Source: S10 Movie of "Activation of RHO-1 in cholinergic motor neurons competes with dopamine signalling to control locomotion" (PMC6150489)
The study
The authors use worm tracking, dispersal assays, genetics and qPCR to ask how the small GTPase RHO-1 in cholinergic neurons and the dopamine re-uptake transporter DAT-1 affect crawling in adult C. elegans.

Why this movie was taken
It is a representative example from a series of strains given different amounts of a dat-1 transgene (1, 10 or 20 ng plasmid injected). This animal carries constitutively active RHO-1 (G14V) under the unc-17 promoter (nRHO-1*), the dat-1(ok157) loss-of-function mutation, and the 10 ng transgene, line 1, with dat-1 expressed from the cat-2 promoter in dopaminergic neurons (the caption prints dat-2, apparently a typo for dat-1). The frames look like plain transmitted light, one panel, with no fluorescent readout. In the tracking assay single 1-day-old adults were recorded for 5 min on a plate with an OP50 bacterial lawn; that this clip comes from that assay is likely but not stated. The background shifts between frames, so the view may follow the worm. No clock or scale bar; frame interval not stated.

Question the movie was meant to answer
What are the body posture and crawling of a worm of this genotype like?

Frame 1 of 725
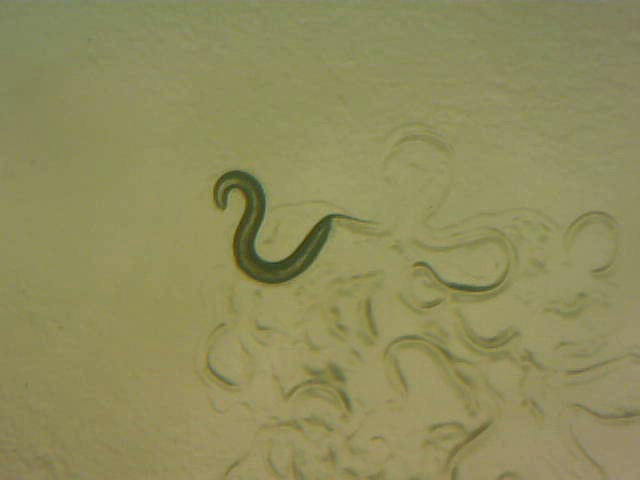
An adult worm crawls by passing bends from head to tail. Cholinergic motor neurons contract body-wall muscle on one side while GABAergic neurons relax the opposite side, and stretch feedback helps carry each bend backward. In this animal, active RHO-1 (G14V) in the cholinergic neurons should raise acetylcholine release, since in earlier work RHO-1 did so by inhibiting the diacylglycerol kinase DGK-1, among other routes. Dopaminergic neurons, which in other studies sense the bacterial lawn and slow crawling, normally retrieve dopamine through DAT-1. Here dat-1 is mutated and then restored in those neurons by a transgene, so the movie asks how posture and crawling look once re-uptake is supplied again.

The worm now holds strongly contracted bends: the blunt end, probably the head, is curled into a tight hook, the midbody forms a deep U, and the slender tail whip trails behind. Bends this deep fit excess cholinergic drive, although one posture cannot separate that from an ordinary turn. Curved grooves crowd the lawn on the tail side, while the surface beyond the head is nearly unmarked. If this worm made them, it has probably been bending deeply and re-covering a small area. Speed and direction cannot be judged yet.

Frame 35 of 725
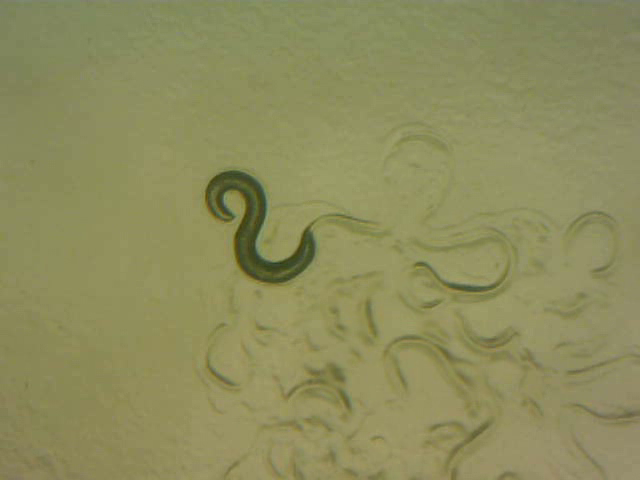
The worm is crawling slowly forward, which supports the blunt end being the head. Its body slides through bends that stay fixed on the agar: the deep midbody U holds its place while the thick posterior is drawn into it and the front hook lengthens. In worm crawling generally, each segment takes up the curvature of the one ahead, and surface grooves resist sideways slip. The advance here is only a small fraction of body length, and no complete new bend forms. The thin line behind now follows the vacated path, so some of what I called the tail whip may be groove.

The head moves more quickly, opening, re-curling, loosening again, then closing most tightly, always toward the same side. Head motor neurons such as SMD and RMD are cholinergic, so active RHO-1 may bias these swings toward deep flexion, though an ordinary turn could look similar. The study's companion clips set the expectation for DAT-1: the worm with active RHO-1 alone coils tightly, whereas the one that also lacks DAT-1 crawls in open waves. A working transgene should therefore bring deep bending back, and the posture here points that way.

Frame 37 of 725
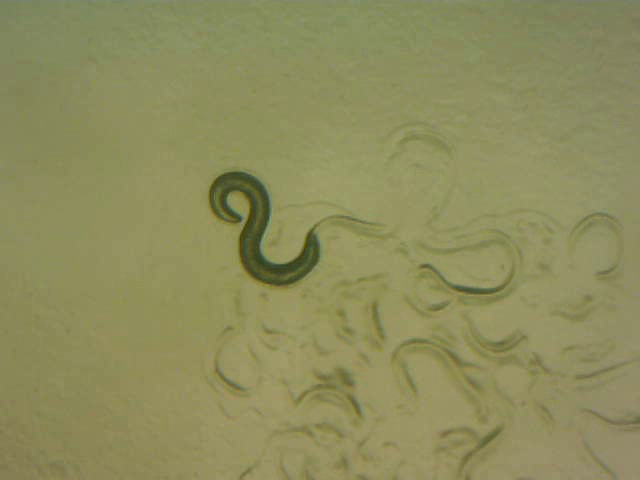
The worm essentially holds its posture over these two frames. The midbody U and the body behind it keep their curvature and their place relative to the surrounding grooves, so the small displacement is the view moving, not crawling. No bend visibly travels along the body, though the interval is too short to call this a pause.

The only possible change is at the head, whose tip lies slightly nearer the neck and almost touches it. This is close to the limit of what two frames can show. It would fit the muscles on the inner side of the hook staying contracted, with the opposite side not yet pulling the head back. Prolonged cholinergic drive from active RHO-1 could sustain such a bend, but a normal worm partway through a deep head turn could look the same. The frames say nothing new about the effect of restored DAT-1.

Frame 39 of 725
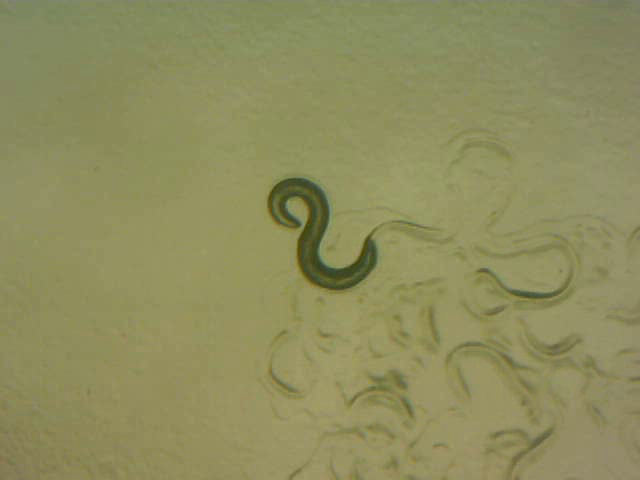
The worm is still holding its posture. The head hook and midbody U stay in register with the surrounding grooves, apart from slight distortion as the view moves, so the large displacement across the field is not crawling. No bend visibly passes backward, and the posterior is not drawn further into the U.

The head tip remains just short of the neck. It shows no clear further closing, so the slight tightening suggested in the previous note gains no support. Muscles along the inner side of the hook are probably still contracted, since nothing shows the opposite side pulling the head back.

Excess acetylcholine release driven by active RHO-1 could prolong such a bend, but two more frames cannot distinguish that from a moment within an ordinary deep turn. They also leave the effect of restored DAT-1 unresolved.

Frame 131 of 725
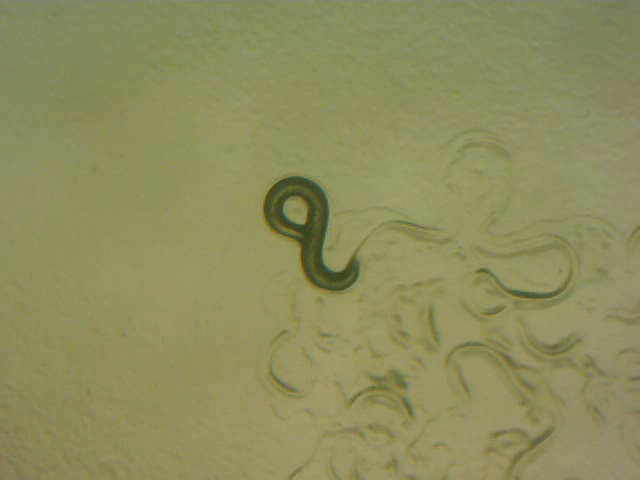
The worm resumes slow forward crawling and closes its head hook into a loop against its own body. The posterior is drawn further into the midbody U, which keeps its place on the agar, while the trace behind lengthens, supporting the view that much of it is groove. The advance is uneven: the head reaches the neck early, the body then nearly stalls while the head flexes more tightly inward, and finally the loop widens as the head extends along the body toward the midbody.

This resembles an omega turn, in which head motor neurons hold muscles contracted on one side while forward waves carry the bend backward. Those turns usually follow a reversal, and none is visible here. Active RHO-1 in cholinergic neurons probably favours such exaggerated bending and makes progress inefficient, though normal worms also turn this way. Self-contact of this kind is typical of the companion clip of active RHO-1 alone and is not evident in the sampled frames of the clip that also lacks DAT-1, so the loop fits a transgene that has restored at least some re-uptake.

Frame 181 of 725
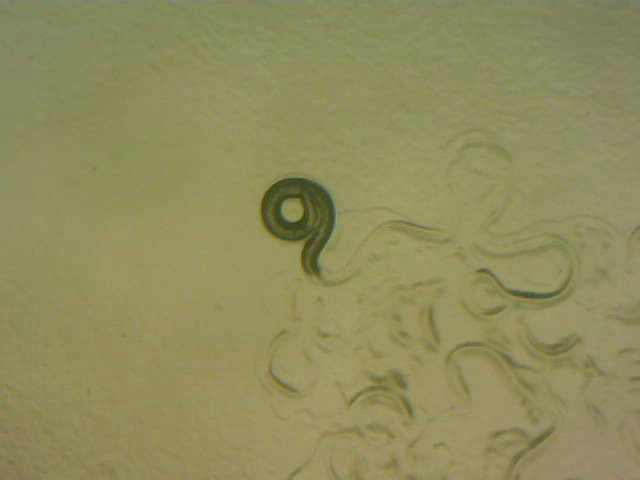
The worm is still moving forward, but its head is winding inside its own loop, so the turn has become a flat spiral. The head slides up the inner face of the body until anterior and posterior lie side by side around a small gap. Meanwhile the posterior follows the U around and has nearly left it. A faint curved groove remains where the tail was, confirming that the line behind is largely track.

My omega-turn comparison now looks weaker: in an ordinary omega turn the head clears the body near the tail, whereas here it turns back inward. Backward propagation of bending still works, since the rear follows the path in front. What seems missing is alternation: the anterior keeps bending to one side with no visible opposing bend. Active RHO-1 in cholinergic neurons could prolong contraction on that side beyond what GABAergic relaxation can balance, though contact with its own body may also guide the head. The worm curls rather than travels, much as the active RHO-1 worm with normal dat-1 does in the companion clip, which fits a dat-1 transgene that works.

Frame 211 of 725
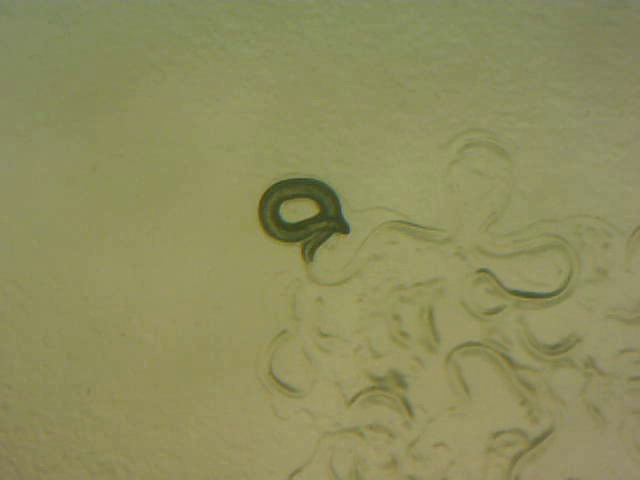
The worm breaks out of its spiral: the head first creeps along the inside of the coil, then pushes across its own body and emerges on the outer side as a blunt point, angled toward the tail. The loop opens from a tight ring into an oval, and the posterior is drawn slightly forward along the same path, so forward propulsion continues. The escape is abrupt compared with the slow creeping before it.

My last note overstated the missing alternation: the anterior can unbend outward. A turn deeper than an omega, in which the worm bends past self-contact and overturns, is known in normal worms as a delta turn (PMC5030097), and this crossing resembles one, although it is slow and very tightly wound. Inner-side head muscles have probably relaxed while opposite-side muscles contract, as when SMD and RMD motor neurons and GABAergic inhibition switch sides. Stiffness and forward thrust against the body could also have forced the crossing. Excess acetylcholine release may therefore deepen and prolong bends without blocking the switch. How much restored DAT-1 contributes remains unresolved.

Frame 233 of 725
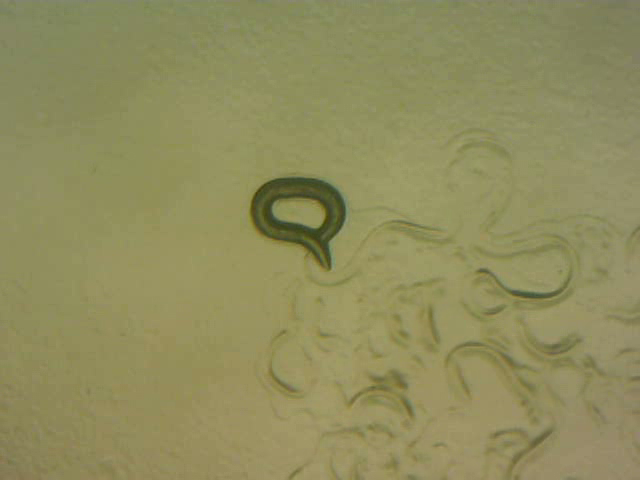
The worm is leaving its coil by bending its head to the opposite side. After crossing its body, the head stalls at the outer edge while the tail is steadily drawn up toward the coil. Only late in the interval does the head swing outward and extend as a tapered tip, bending opposite to the loop behind it. The tail is no longer distinct beside the head, and only a faint groove marks where it lay; its tip is probably hidden against the crossing.

This is the clearest opposing bend so far. It favours the last note's active muscle switch over a purely mechanical crossing, although release from contact could help. Cholinergic head motor neurons have probably changed sides while GABAergic inhibition relaxes the previously contracted muscle. The loop also widens rather than strictly holding its track, so its muscles may be partly relaxing or the body slipping sideways. Active RHO-1 has therefore not abolished alternation in this animal. The slow exit fits active RHO-1 with re-uptake working, because losing DAT-1 makes such worms more open in the companion clip, but one exit cannot prove it.

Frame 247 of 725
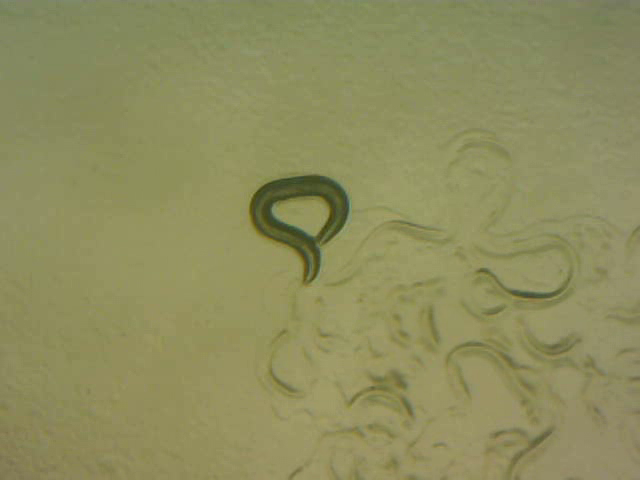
The worm carries its new opposing bend backward from the head into the neck, which is how an alternating crawling wave spreads. The head advances past the crossing and swings steadily across, its tip first pointing outward and then curling toward the side opposite the loop. The neck behind it straightens and then joins this curve, so the oval loop becomes a teardrop. Most of the extension comes early; later the tip mainly curls further.

The thin tail now shows as a separate taper abutting the neck, which supports my guess that it was hidden at the crossing.

Motor neurons on the new side are probably exciting muscle while GABAergic inhibition and stretch feedback release the old bend segment by segment. Active RHO-1 therefore still permits the side switch and its backward spread, although the midbody keeps its strong curve. The head turns back toward grooved lawn, so deep turning still limits dispersal here; the contribution of restored DAT-1 remains unknown.

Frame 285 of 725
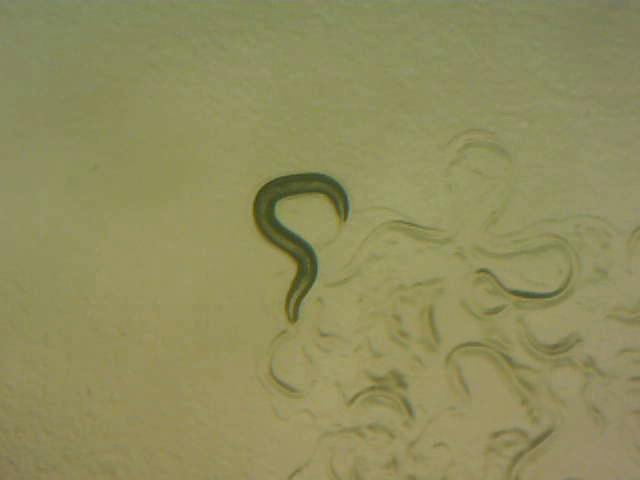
The worm completes its exit from the turn and returns to ordinary forward crawling, its body now an S instead of a closed coil. The tail slides off the neck and around the old loop as the head advances by a similar distance, leaving a faint groove where the tail lay. The midbody curve nearly holds its place on the agar, so propulsion again comes from bends that the body passes through, with less of the sideways slip I suspected during the exit.

The head straightens, flexes strongly away from the loop, then re-extends, its tip turning slightly the other way. The bend it made now sits in the neck and anterior body, so it is still spreading backward. Head motor neurons are probably alternating sides, with GABAergic inhibition releasing each bend. This weakens my earlier idea of persistently one-sided contraction: active RHO-1 may deepen bends, but this dat-1 transgenic animal can still coordinate them. Progress remains modest, a fraction of a body length, and dopamine re-uptake's share stays unknown.

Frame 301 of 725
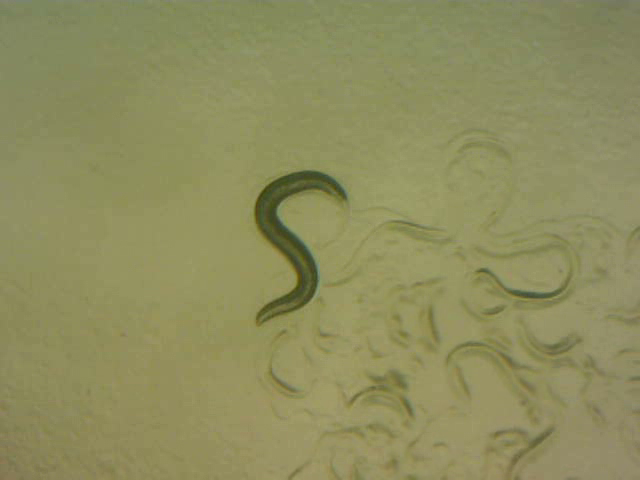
The worm keeps crawling forward and deepens the bend in its anterior body, opposite the midbody curve, as its head swings further to that side. Most of the swing comes early. At the end only the tip flexes back toward the loop side, perhaps the start of the next bend or just a small exploratory head movement. The anterior bend stays almost fixed on the agar while the neck moves into it and the tail slides along the old loop, exposing more groove, so undulation is producing thrust with little slip.

Cholinergic motor neurons are probably exciting muscle on the inner side of this bend while GABAergic neurons relax the other. The repeated flexion to one side fits active RHO-1 deepening bends, but the returning tip shows that alternation persists. The advance is still only about a tenth of a body length. The head now points toward less-marked lawn, so the earlier turn toward grooved lawn did not set its lasting heading; restored DAT-1's contribution stays open.

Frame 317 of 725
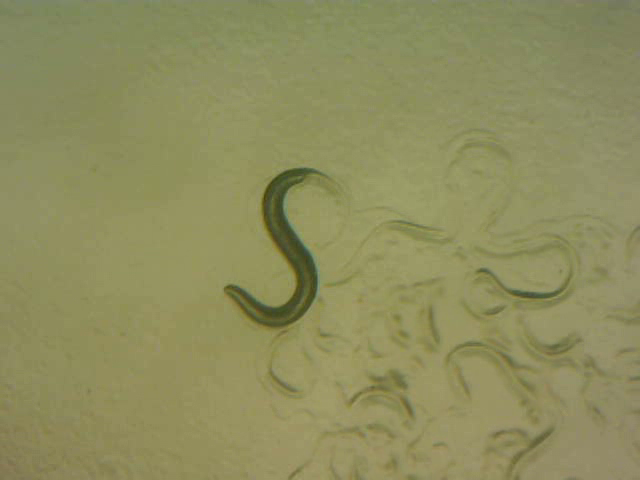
The worm crawls forward while its head swings on toward the inside of the anterior bend, deepening it into a U. The tip's slight backward flexion disappears early, so I now read it as a brief exploratory movement rather than the start of the next full bend. Most of the swing comes before the final frames; then the neck straightens and the tip flexes slightly outward, perhaps a new attempt to alternate.

The bend is growing at its front as head and neck advance, while the body behind follows and the posterior slides around the old loop, leaving more groove. The worm slides forward by about a sixth of its length, roughly twice as far per frame as in the previous interval, so it can speed up once its body is free of self-contact. Cholinergic excitation of the inner muscles, with GABAergic relaxation opposite, probably sustains this flexion. Active RHO-1 could make it deeper, yet bends still propagate and drive progress. The head reaches nearly unmarked lawn, but this single animal cannot reveal restored DAT-1's contribution.

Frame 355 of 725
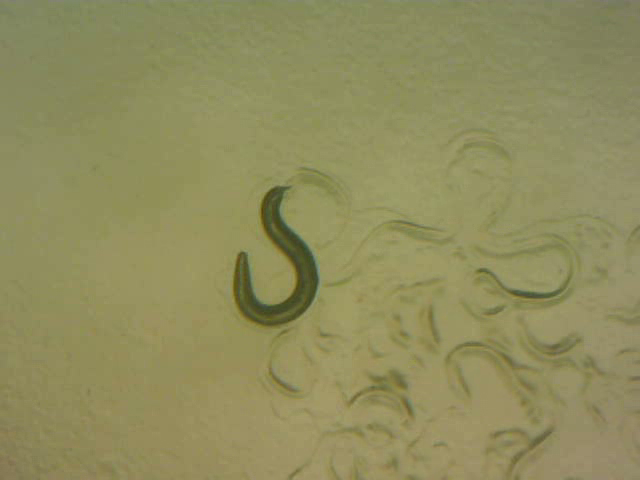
The worm crawls forward and then comes to a stop, while it turns the anterior U into a deeper hook that points the head back alongside its own midbody. The tip first flexes further outward, then the head swings abruptly inward. After that it mainly extends, with another brief outward flexion before straightening. The outward flexion I called a possible attempt to alternate therefore did not become a body bend.

Small, quick head movements seem to ride on a slower, sustained bend. In other work, RMD and SMD motor neurons drive such head movements. Here, inner-side muscles behind the head probably stay strongly excited, consistent with active RHO-1 raising acetylcholine release, though a normal deep turn could look similar.

The bends stay nearly fixed on the agar while the tail withdraws along the rear curve, exposing its groove, so propulsion occurs with little slip. The worm advances about an eighth of its length, nearly all in the first two thirds of the interval; then the body halts and the pointed tail tip begins to push out again, perhaps the end of the forward run. Its new heading makes it curl back rather than disperse. Such deep bending fits restored re-uptake, since without DAT-1 the active RHO-1 worm stays more open in the companion clip.

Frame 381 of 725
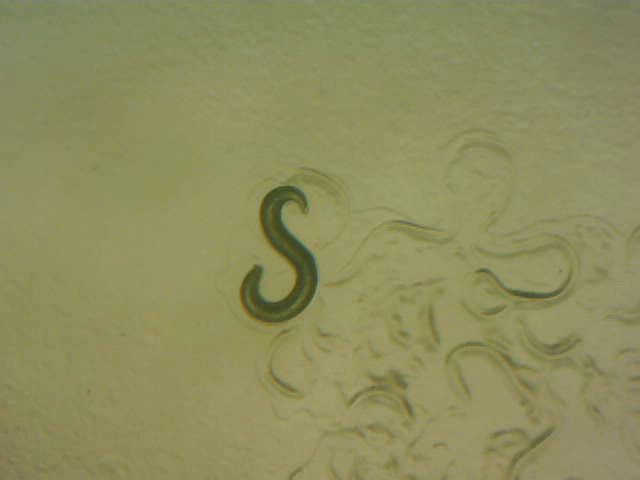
The worm has switched from forward crawling to a slow reversal. Its tail pushes backward and hooks around the rear curve, inside the broad groove it had just vacated rather than along it, so the posterior is forming a fresh, tighter bend. The head withdraws from the front hook, leaving a faint outline of where it lay. Both ends move by up to roughly a tenth of body length and the main bends stay nearly in place on the agar, so this is backward sliding with traction rather than shortening, with little sideways slip.

In other studies, command interneurons such as AVA drive reversals through A-type motor neurons. These are also cholinergic, so active RHO-1 should act there too and could tighten the tail hook, yet this worm can still change direction. The head keeps moving independently: it flexes inward, partly straightens, then flexes inward again as it retreats.

The reversal begins to cancel the recent advance, adding to poor dispersal alongside deep bending. Normal worms reverse too, so the switch itself cannot be assigned to RHO-1 or to restored DAT-1.

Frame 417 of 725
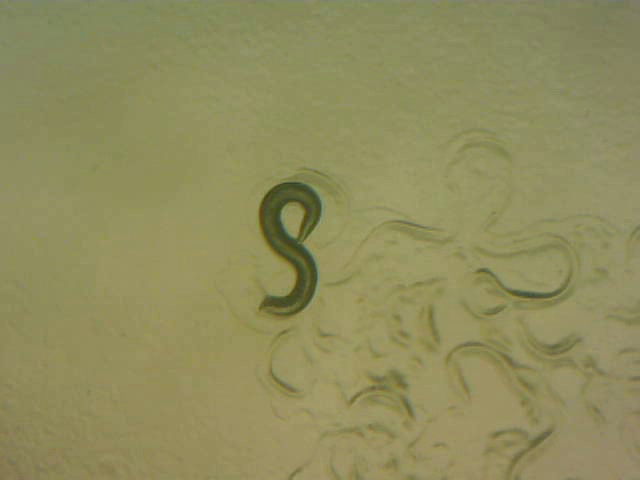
The worm continues its reversal. The tail rounds the rear curve fairly steadily until its tip meets the midbody, closing the rear into a loop, and its advance then slows. Meanwhile the head withdraws from the front hook, leaving a faint outline of where it lay. The head moves back by roughly a sixth of body length, cancelling still more of the earlier advance.

The S-shaped middle stays nearly fixed on the agar, so bends are still giving traction. The tail's curve still lies inside the broad old groove, so posterior muscles are probably holding and tightening the new bend, driven by cholinergic A-type motor neurons, which in other work generate backward waves. Active RHO-1 could exaggerate this bend.

Late on, the head tip flexes outward, but much of the hook disappears by withdrawal rather than unbending. Deep curvature therefore appears in reverse too; restored DAT-1's share remains unknown.

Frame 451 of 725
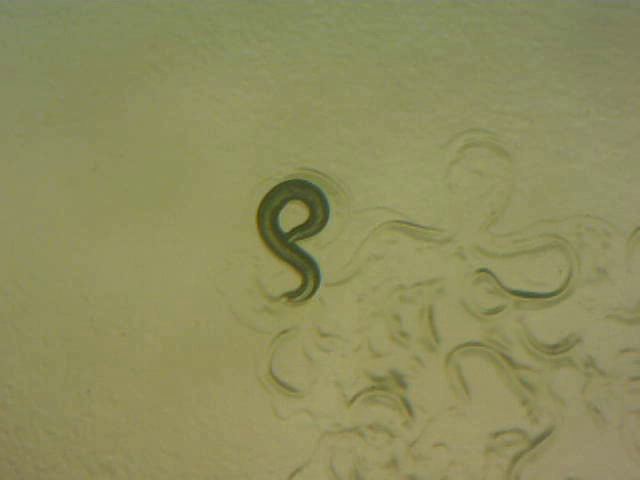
The worm keeps reversing, but its tail has run into its own midbody, so backward movement now widens the rear loop. The posterior presses closer against the midbody until the thin tail tip is no longer distinct, and the gap rounds out as the outer side of the loop shifts outward. The body probably slips sideways here because backward thrust meets self-contact. Sustained inner-side contraction may keep the loop closed, with cholinergic A-type motor neurons supplying the backward drive.

The head withdraws slowly, by roughly a tenth of body length, leaving a faint outline. It also swings outward midway, briefly straightening the hook, then bends inward again. Head muscles therefore still alternate during the reversal, but the outward bend does not last.

Active RHO-1 could favour this tight posterior coil by raising acetylcholine release. The worm again spends its movement folding rather than dispersing, as in the companion clip of active RHO-1 with normal dat-1, though ordinary reversals can also end in deep bends.

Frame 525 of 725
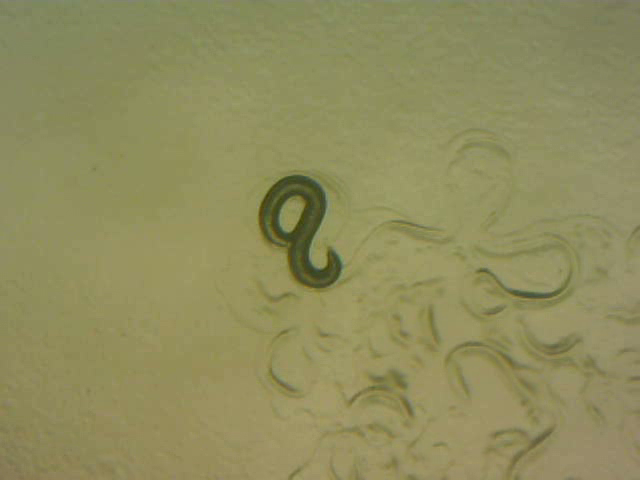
The worm keeps reversing. Contact with its own midbody only delayed the tail: it slides down the inner face of the neck, past the head, and emerges by roughly a third of body length. The two ends overlap midway, but the emerging tip's sharp taper and the continuous shortening of the head-side arm identify it as tail. The loop narrows but stays almost in place, so the body mostly slides around it.

The tail hooks opposite to the loop, the clearest new alternating bend in reverse. Cholinergic A-type motor neurons have probably switched sides while GABAergic inhibition releases the old bend, though pushing along the neck may also guide the tail outward. The head uncurls early, swings to the loop side, then withdraws until it abuts the posterior.

Active RHO-1 thus leaves backward alternation intact, while bends stay deep. The worm still turns on the spot, which is what active RHO-1 with working re-uptake would predict, since the companion clip lacking DAT-1 shows shallower waves.

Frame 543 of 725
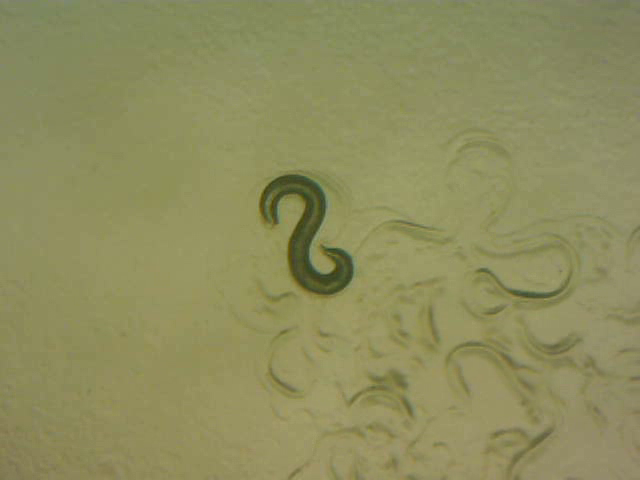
The worm keeps reversing, and backward sliding now frees it from contact with itself. The head withdraws along its side of the former loop, leaves the posterior about two-thirds of the way through, and retreats by roughly a tenth of body length in all. Because the loop's outer curve stays almost in place on the agar, the coil opens mainly by withdrawal rather than by the head unbending, leaving an S-shaped body.

At the other end, the tail bend grows and bulges outward while its sharp tip curls in toward the midbody, which again identifies it as tail. The opposing bend is therefore no longer explained by guidance along the neck alone. Cholinergic A-type motor neurons are probably exciting its inner muscles while GABAergic neurons relax the opposite side.

Active RHO-1 may deepen this curl, but the two-bend posture shows that alternation during reversal is maintained. Restored DAT-1's contribution is still unresolved.

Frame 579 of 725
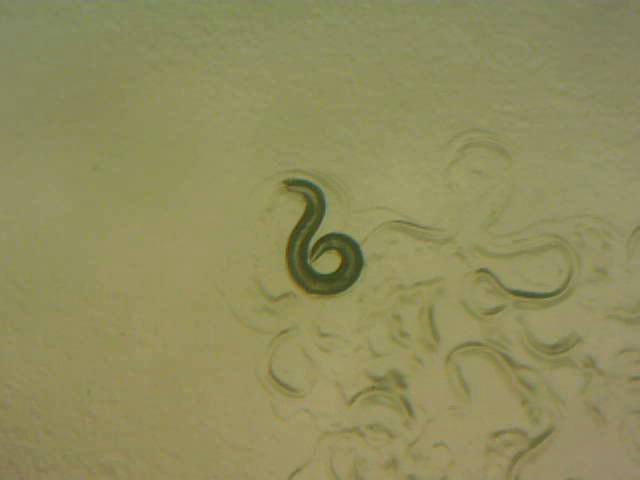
The worm keeps reversing and coils its posterior again, this time to the side opposite the earlier rear loop. The tail curls in until its sharp tip meets the midbody about midway, then is guided along that inner face into the bend, leaving an almost closed ring. The ring's outer side shifts outward while its base nearly holds its place, so backward thrust against self-contact is probably widening it by sideways slip.

The head withdraws fairly steadily by roughly a sixth of body length, leaving a faint outline. Late on, its tip also flexes outward, so its hook disappears partly by unbending.

A small bump just behind the middle of the body, probably the vulva, sits on the outer face of this bend, so the ring probably closes on the dorsal side and the earlier rear loop on the ventral side. Posterior bends deep enough to meet the body have therefore formed on both sides, which argues against a one-sided bias and fits generally excessive bending. Active RHO-1 in cholinergic A-type motor neurons could produce this by raising acetylcholine release without stopping alternation. How much restored DAT-1 adds cannot be read from one ring.

